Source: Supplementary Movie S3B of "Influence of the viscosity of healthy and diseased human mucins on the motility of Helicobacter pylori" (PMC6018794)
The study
The authors track particles and bacteria in solutions of human gastric mucins, pig gastric mucin (PGM) and Brucella broth (BB10). They compare H. pylori strain J99 wild type with its isogenic mutant J99ΔbabAΔsabA, which lacks two adhesins (BabA and SabA) that bind sugar structures on mucins.

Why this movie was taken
It is the sample video of the mutant in BB10, the mucin-free reference medium. Single-panel phase contrast, 40x objective, no fluorescent marker, focused mid-plane between slide and coverslip, at room temperature. Liquid-grown bacteria were added at 10% by volume to broth containing 10% phosphate buffer; the table lists 45 min incubation at 37 °C for BB10, but the time and pH for this clip are not stated. Filmed at 33 frames per second; the printed clock runs from 0.03 to 9.00 s. Scale bar 15 µm. No individual objects are labelled.

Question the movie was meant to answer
How, if at all, do bacteria lacking these adhesins move in broth, and how does this vary between cells?

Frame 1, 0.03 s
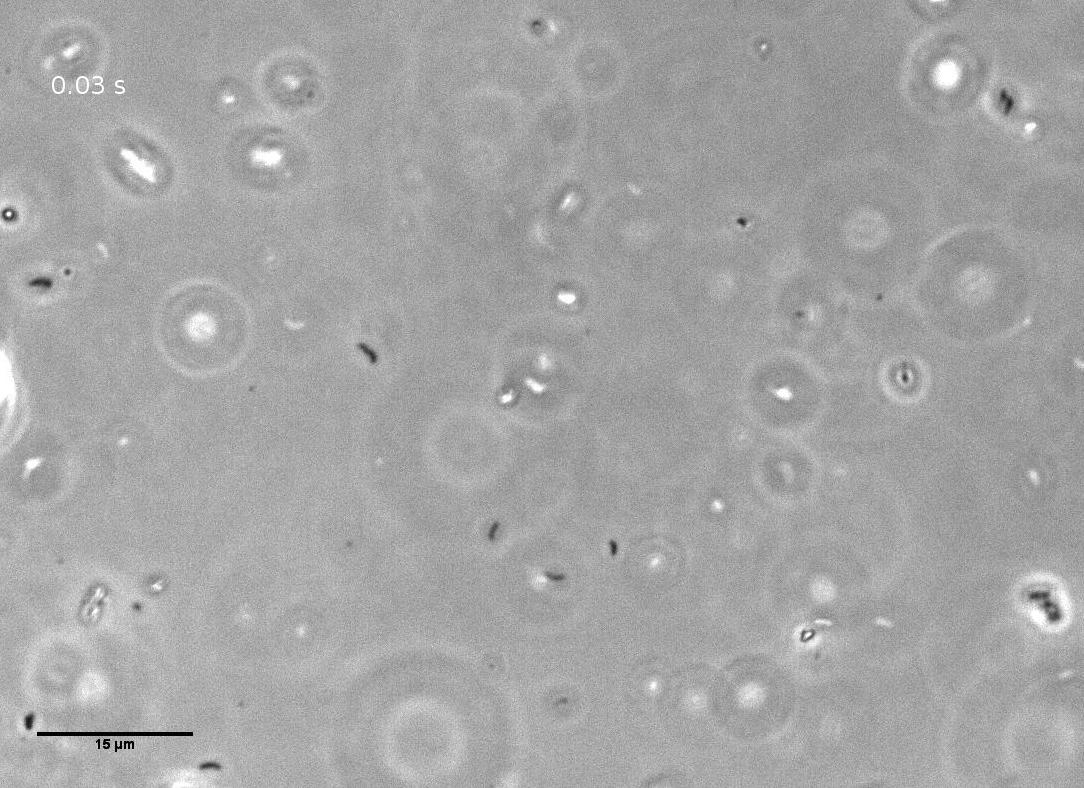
These are *Helicobacter pylori*, short curved-to-helical rods that swim with a tuft of sheathed flagella at one pole. Known from other work, ion-driven motors rotate the flagella, the cell body counter-rotates, and switching motor direction makes the cell reverse. BabA and SabA, the outer-membrane adhesins deleted here, grip fucosylated Lewis b and sialylated sugars on mucins and are not parts of the flagellar motor. Broth offers no gastric mucin to bind and little viscous resistance, so this clip tests the mutant's baseline: which cells propel themselves, how fast and how straight, and which only jiggle by Brownian motion.

At this moment the cells are spread singly through the depth of the fluid. Those near the focal plane appear as dark, slightly bent rods about 2 µm long, while those above or below it turn bright or ringed, so brightness reports depth rather than viability. Some bodies sit together, including a compact clump of several dark ones at the right, perhaps sister cells that have not separated or cells stuck together; small round specks could be coccoid cells or debris. Flagella are too thin to see, and a single frame cannot tell swimmers from drifting cells. The rods point in many directions, with no obvious common alignment.

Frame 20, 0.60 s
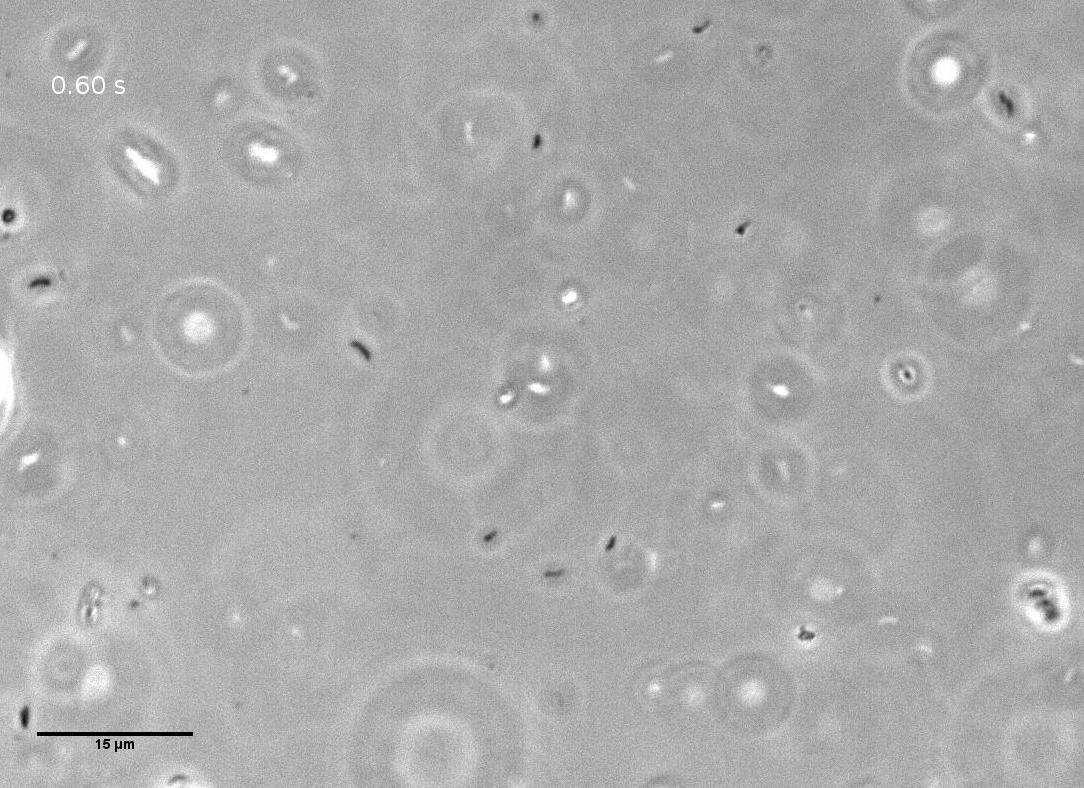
The adhesin mutant has a working swimming apparatus, and the population already splits into swimmers and non-swimmers. A rod near the top of the field keeps nearly to one line at roughly 18 µm/s, and another below it heads a different way at similar speed. A deep, ringed cell glides at about 11 µm/s past a neighbour that stays put. Currents would carry neighbours together, so these runs are almost certainly flagellar propulsion, and losing BabA and SabA has not abolished it. I see no clear reversal in this half second.

Most rods shift by less than about a micrometre while some turn, as small rods do under Brownian motion; their motors may be idle, or their flagella missing or broken. The clump at the right also stays in place.

One correction: of the bodies that seemed to sit together, the bright-dark pair low in the centre was a chance overlap, because the bright cell swam on, leaving the dark rod behind.

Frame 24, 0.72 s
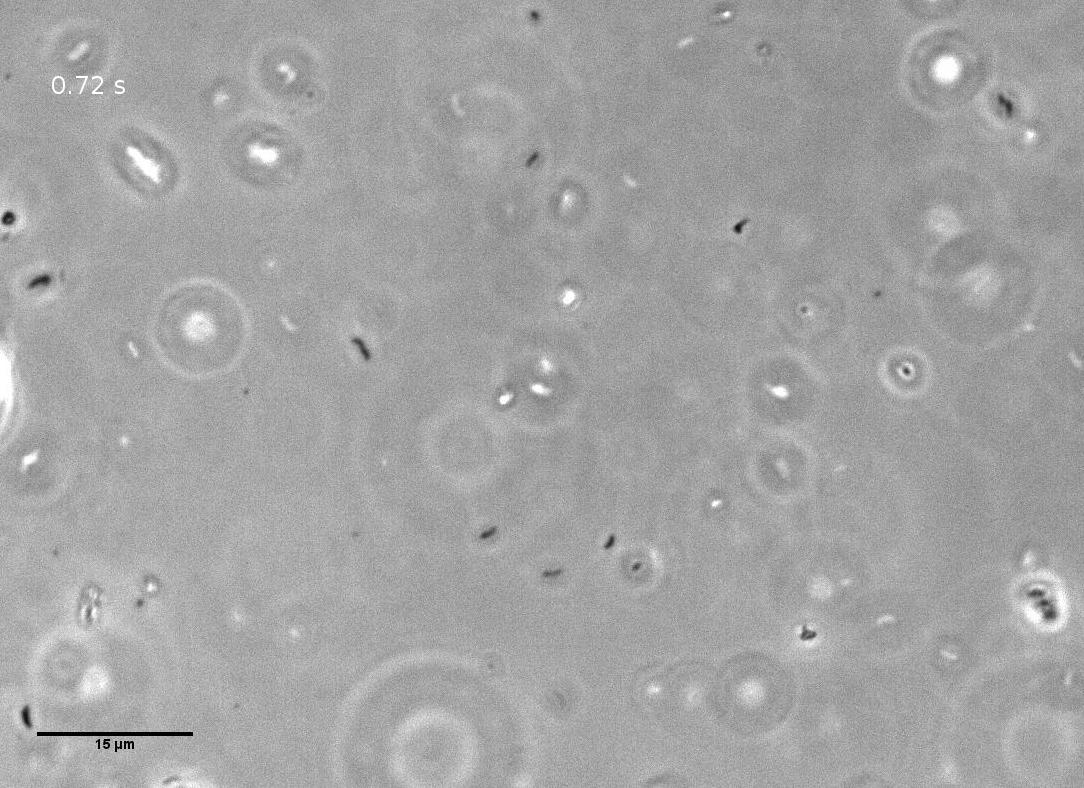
Swimming stays confined to a subset of the adhesin mutants, and those cells move independently and in three dimensions. The fast rod at the top of the field holds its course at about 20 µm/s, and its image turns from dark to bright, so it is probably tilting or leaving the focal plane. A paler rod behind it runs almost parallel at the same speed. Shared flow is unlikely, because a ringed cell nearby hardly moves, and toward the middle one rod heads up the field at about 23 µm/s while a dark rod close by goes down at about 15. Such opposite courses fit each cell following its own polar flagella.

Low in the centre, a ringed cell shifts about a micrometre and gains a dark core beside a rod that stays put, so it is probably changing depth or tilting. Speeds across the focal plane are therefore minimum estimates.

A small bright body closes on the stationary clump at about 12 µm/s, but contact is not shown. I see no clear reversal, though 0.12 s is too short to judge how often the cells reverse.

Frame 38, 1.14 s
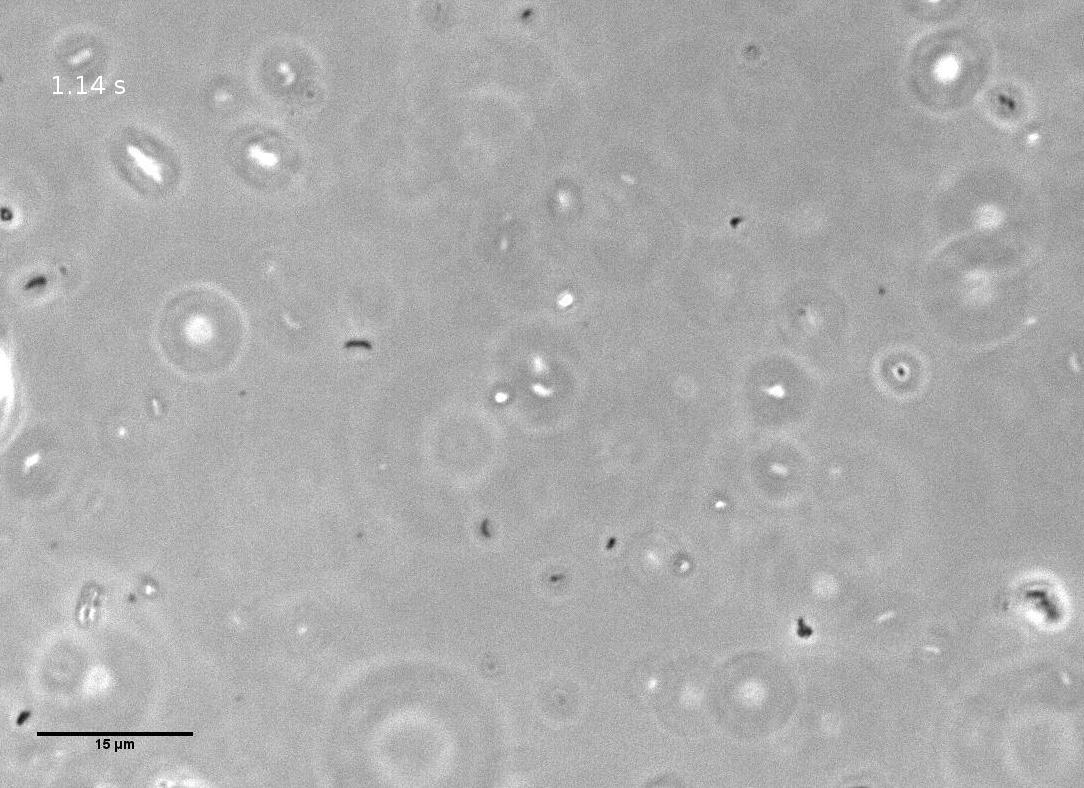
The adhesin mutants' motors can switch direction as well as drive forward. A pale rod below and left of the clump runs toward it at about 20 µm/s, turns back at 0.87 s within a frame or two, and retreats almost along its own path at about 12. Neighbours stay put, so this is a reversal. Its two speeds fit other work, in which *H. pylori* retraces its path after reversing and swims about 1.5 times faster in one mode than in the other (PMC7834020).

Other swimmers keep their courses across the focal plane for the whole 0.4 s. The dark-cored cell low in the centre settles an earlier question: it is swimming, because it travels about 4.4 µm, roughly 10 µm/s, changing from ringed to dark to bright as it passes through focus, and leaves a pale neighbour behind. The upward-heading rod continues at about 20 µm/s and blurs, a slender rod on the left descends at about 14, and a deep cell at the upper right crosses above or below a stationary one at about 10.

The small body nearing the clump skims its edge at about 11 µm/s without slowing, so I see no sign of capture. Two dark rods turn by 50° or more almost in place, which could be rotational diffusion or weak, unproductive flagellar activity.

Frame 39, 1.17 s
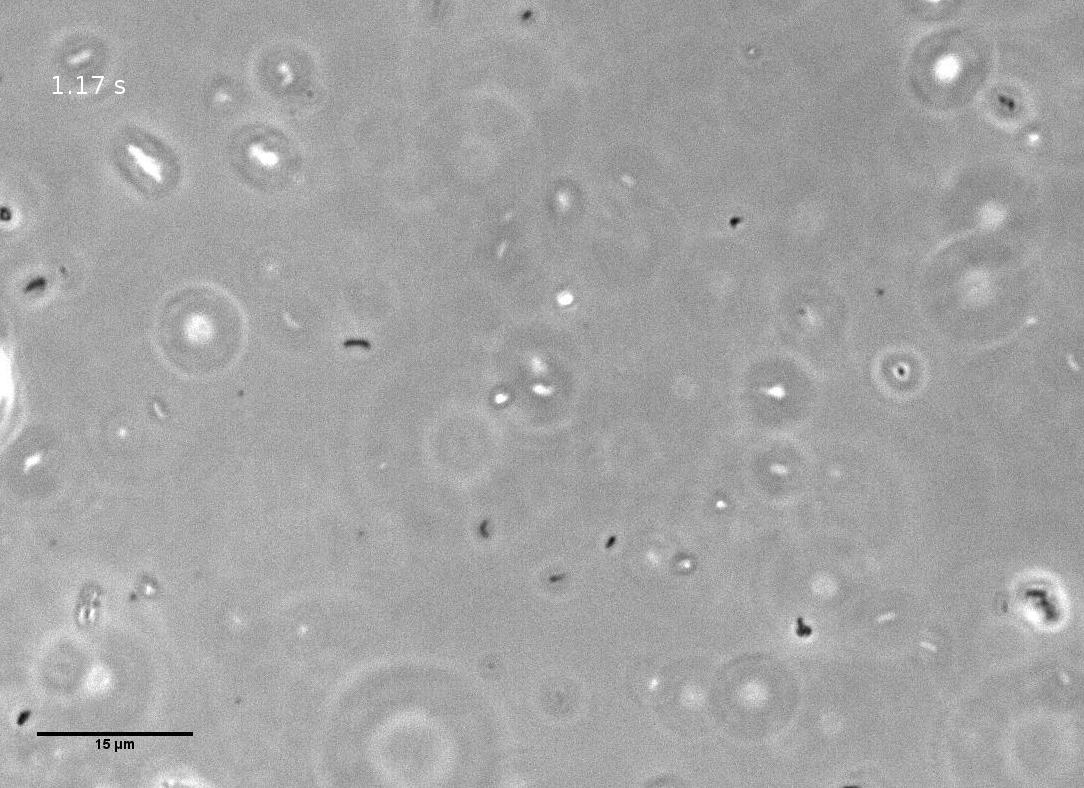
In this single 0.03 s step, the mutants that were swimming keep swimming and the others stay put, so nothing suggests a change in motor state or a reversal. The slender rod on the left advances another half micrometre or so, in line with its earlier pace, while its long axis swings by roughly 20° and its bend shows more clearly. A pale rod at the lower right, left of the clump's underside, also moves about half a micrometre up and leftward, and its axis tilts too.

Such quick tilting during forward motion is probably body wobble: in other work, the curved *H. pylori* body counter-rotates against its flagella, so its projected shape keeps changing. A slight turn or change of focus could look the same, and one frame pair cannot give a rotation rate.

The curved dark rod left of centre, the large ringed cell beside it and the clump hold position, so bulk flow does not explain the swimmers' steps.

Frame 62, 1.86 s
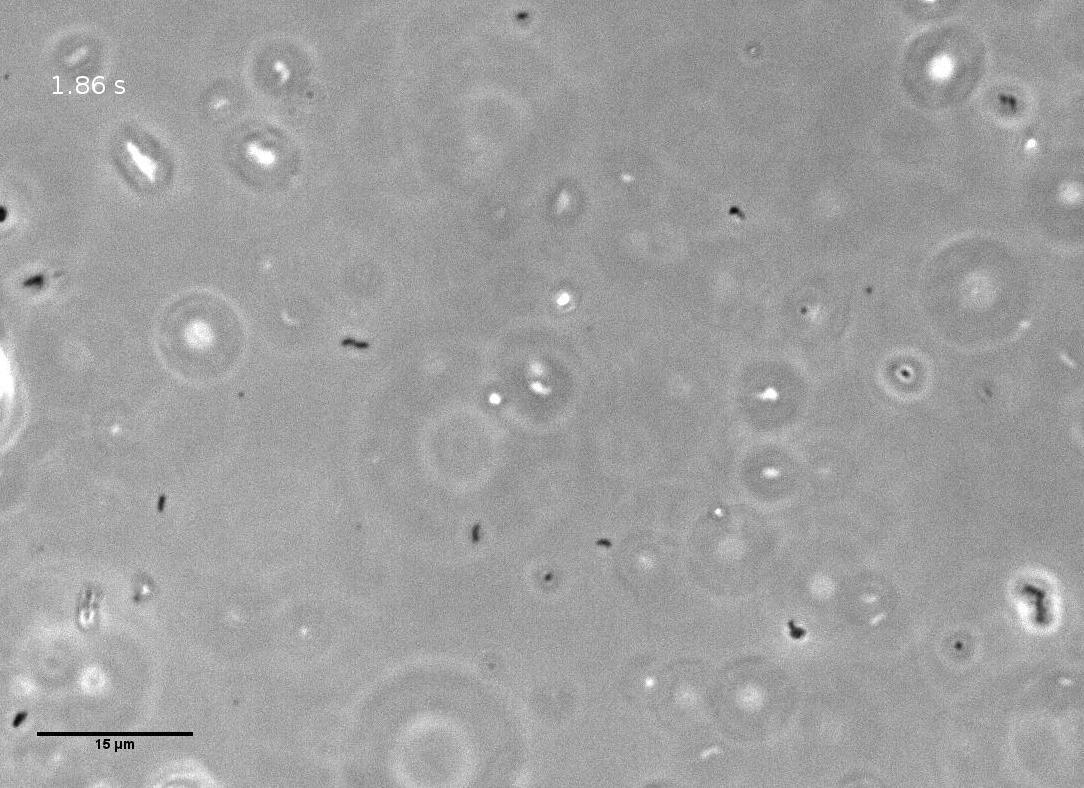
The mutant's motors sustain straight runs, and one cell shows a possible change of motor state. A bright rod at the left edge barely moves until roughly 1.4-1.5 s, then leaves outward at about 10 µm/s. That could be flagella restarting, or the end of a reversal pause; its earlier direction is unclear.

Other swimmers hold course: the slender rod on the left comes into focus at about 13 µm/s, and a cell entering from the right edge runs straight at about 19 while its projected tilt varies, again suggesting body wobble. Two close passes end without capture. The small body near the clump appears to swim away at about 9 µm/s, and the pale rod at lower right crosses over or under a stationary cell.

Stationary cells share a leftward drift of only about half a micrometre. The curved dark rod changes from a smooth arc to a wavy outline almost in place, probably a helical body rolling by Brownian motion or weak flagellar torque.

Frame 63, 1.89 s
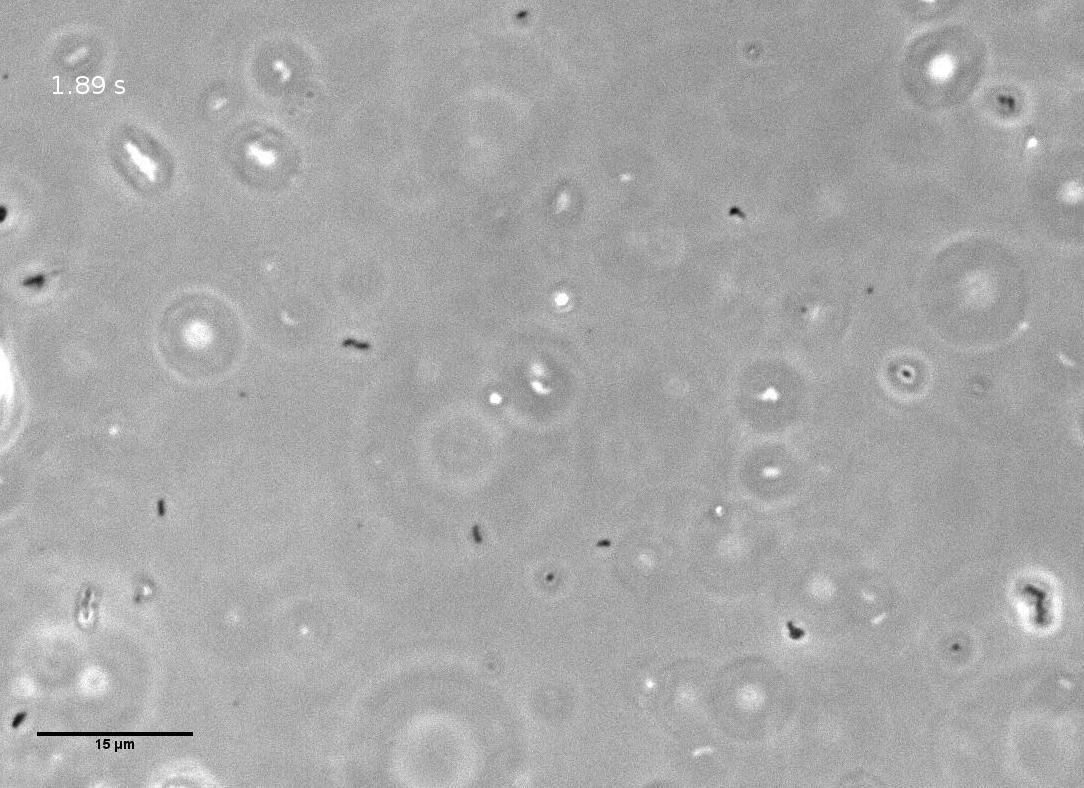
The swimming mutants keep propelling themselves and the non-swimmers stay put, so no motor visibly stops or reverses in this 0.03 s. The slender rod on the left advances about 0.4 µm down the field, or 14 µm/s, close to its earlier pace, while its axis swings by roughly 15° until it lies nearly along its path. Repeated tilting without loss of progress strengthens the case for body wobble, probably from counter-rotation against the flagella.

A pale rod at the bottom, left of the clump, moves about 0.7 µm leftward and changes from straight to bent, consistent with a curved body rolling as it swims. The fast cell that came in from the right edge holds its line while its image shortens from a faint rod to a ringed spot, so it is passing out of the focal plane and perhaps tilting end-on, with its motors still running.

The wavy dark rod and the clump stay in place, while a short rod low in the centre tilts with little travel, which Brownian rotation could explain.

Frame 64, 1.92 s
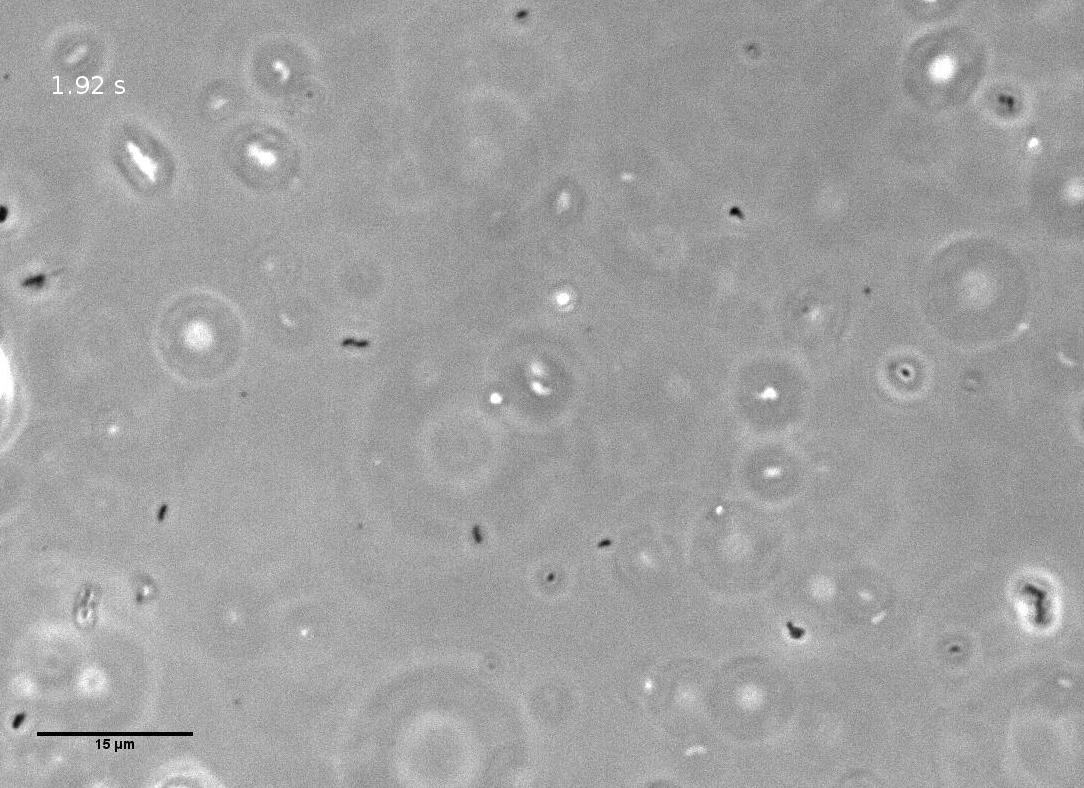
The swimming mutants carry on with their motors engaged, and no stop or reversal is visible in this 0.03 s. The slender rod on the left moves about 0.45 µm further down the field, near its earlier 14 µm/s, while its axis swings roughly 20° away from its path again. Repeated tilting around a steady course fits body wobble better than steering, although three short steps cannot establish a wobble period. The pale rod at the bottom, left of the clump, is among the fastest: it covers about 0.8 µm, or roughly 25 µm/s, leftward and still bent.

The ringed cell that entered from the right edge advances about 0.8 µm, up and leftward, and looks elongated again. Its image has gone from rod to spot to rod within two frames while its course and pace held, so it is probably tilting as it rolls, besides changing depth.

The short rod low in the centre also tilts by roughly 20°, but without clear travel, so rotation alone does not identify a swimmer. The wavy rod and clump stay put.

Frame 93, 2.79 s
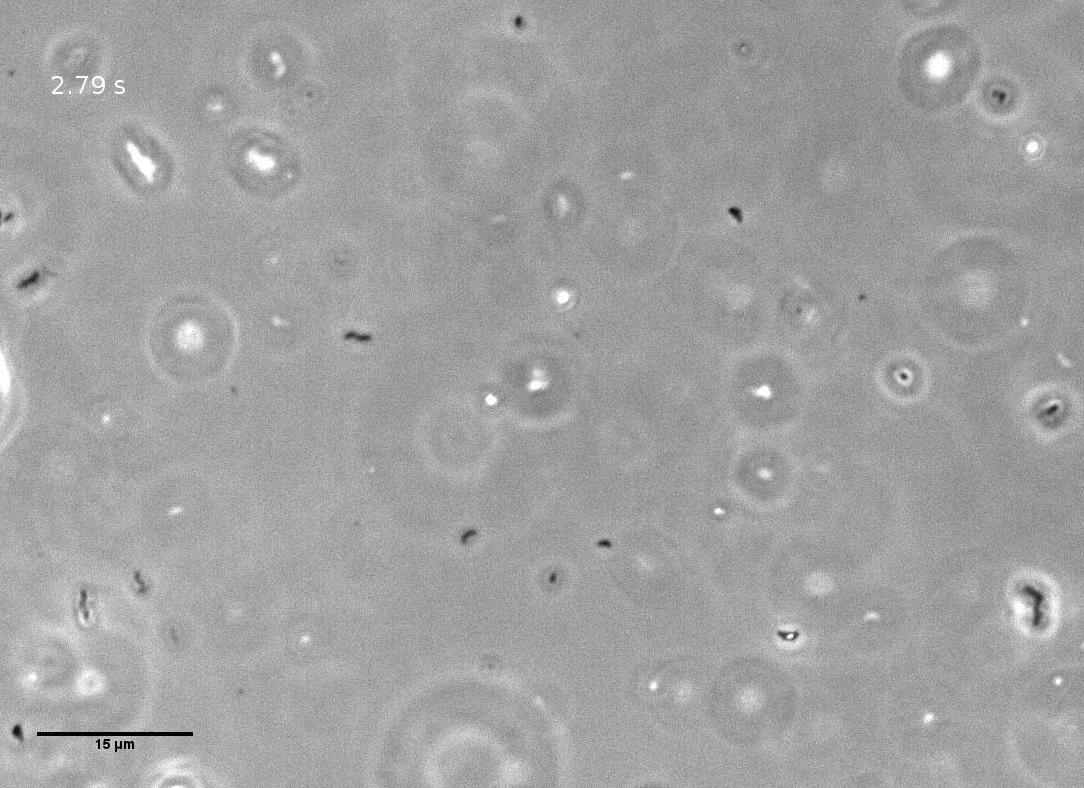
The swimming mutants show both long runs and a second reversal. The ringed cell that entered at 1.3 s covers another 19 µm almost straight at roughly 22 µm/s, passing one stationary cell and reaching the image of another. The slender rod on the left has now held about 13-14 µm/s since the clip began, 2.7 s without a break; it passes a stationary wavy cell without being caught and then fades as it leaves focus. So motors can stay engaged for seconds.

The pale rod left of the clump that backed away at 0.87 s slows to about 8 µm/s, almost halts at roughly 2.1 s beyond the stationary cell it had crossed, and then swims off the other way at about 17-19, fading with depth. This run of about 1.2 s between two turns, fast, slow and fast again, fits the run-reverse-reorient swimming described for *H. pylori* in broth (PMC10058440).

Slower swimmers also persist. The small body that skimmed the clump still travels down the field at about 8 µm/s, changing from dark to bright, while another enters from the right edge at a similar pace. Non-swimmers drift leftward by about half a micrometre, far too little to explain these runs. The clump stays in place.

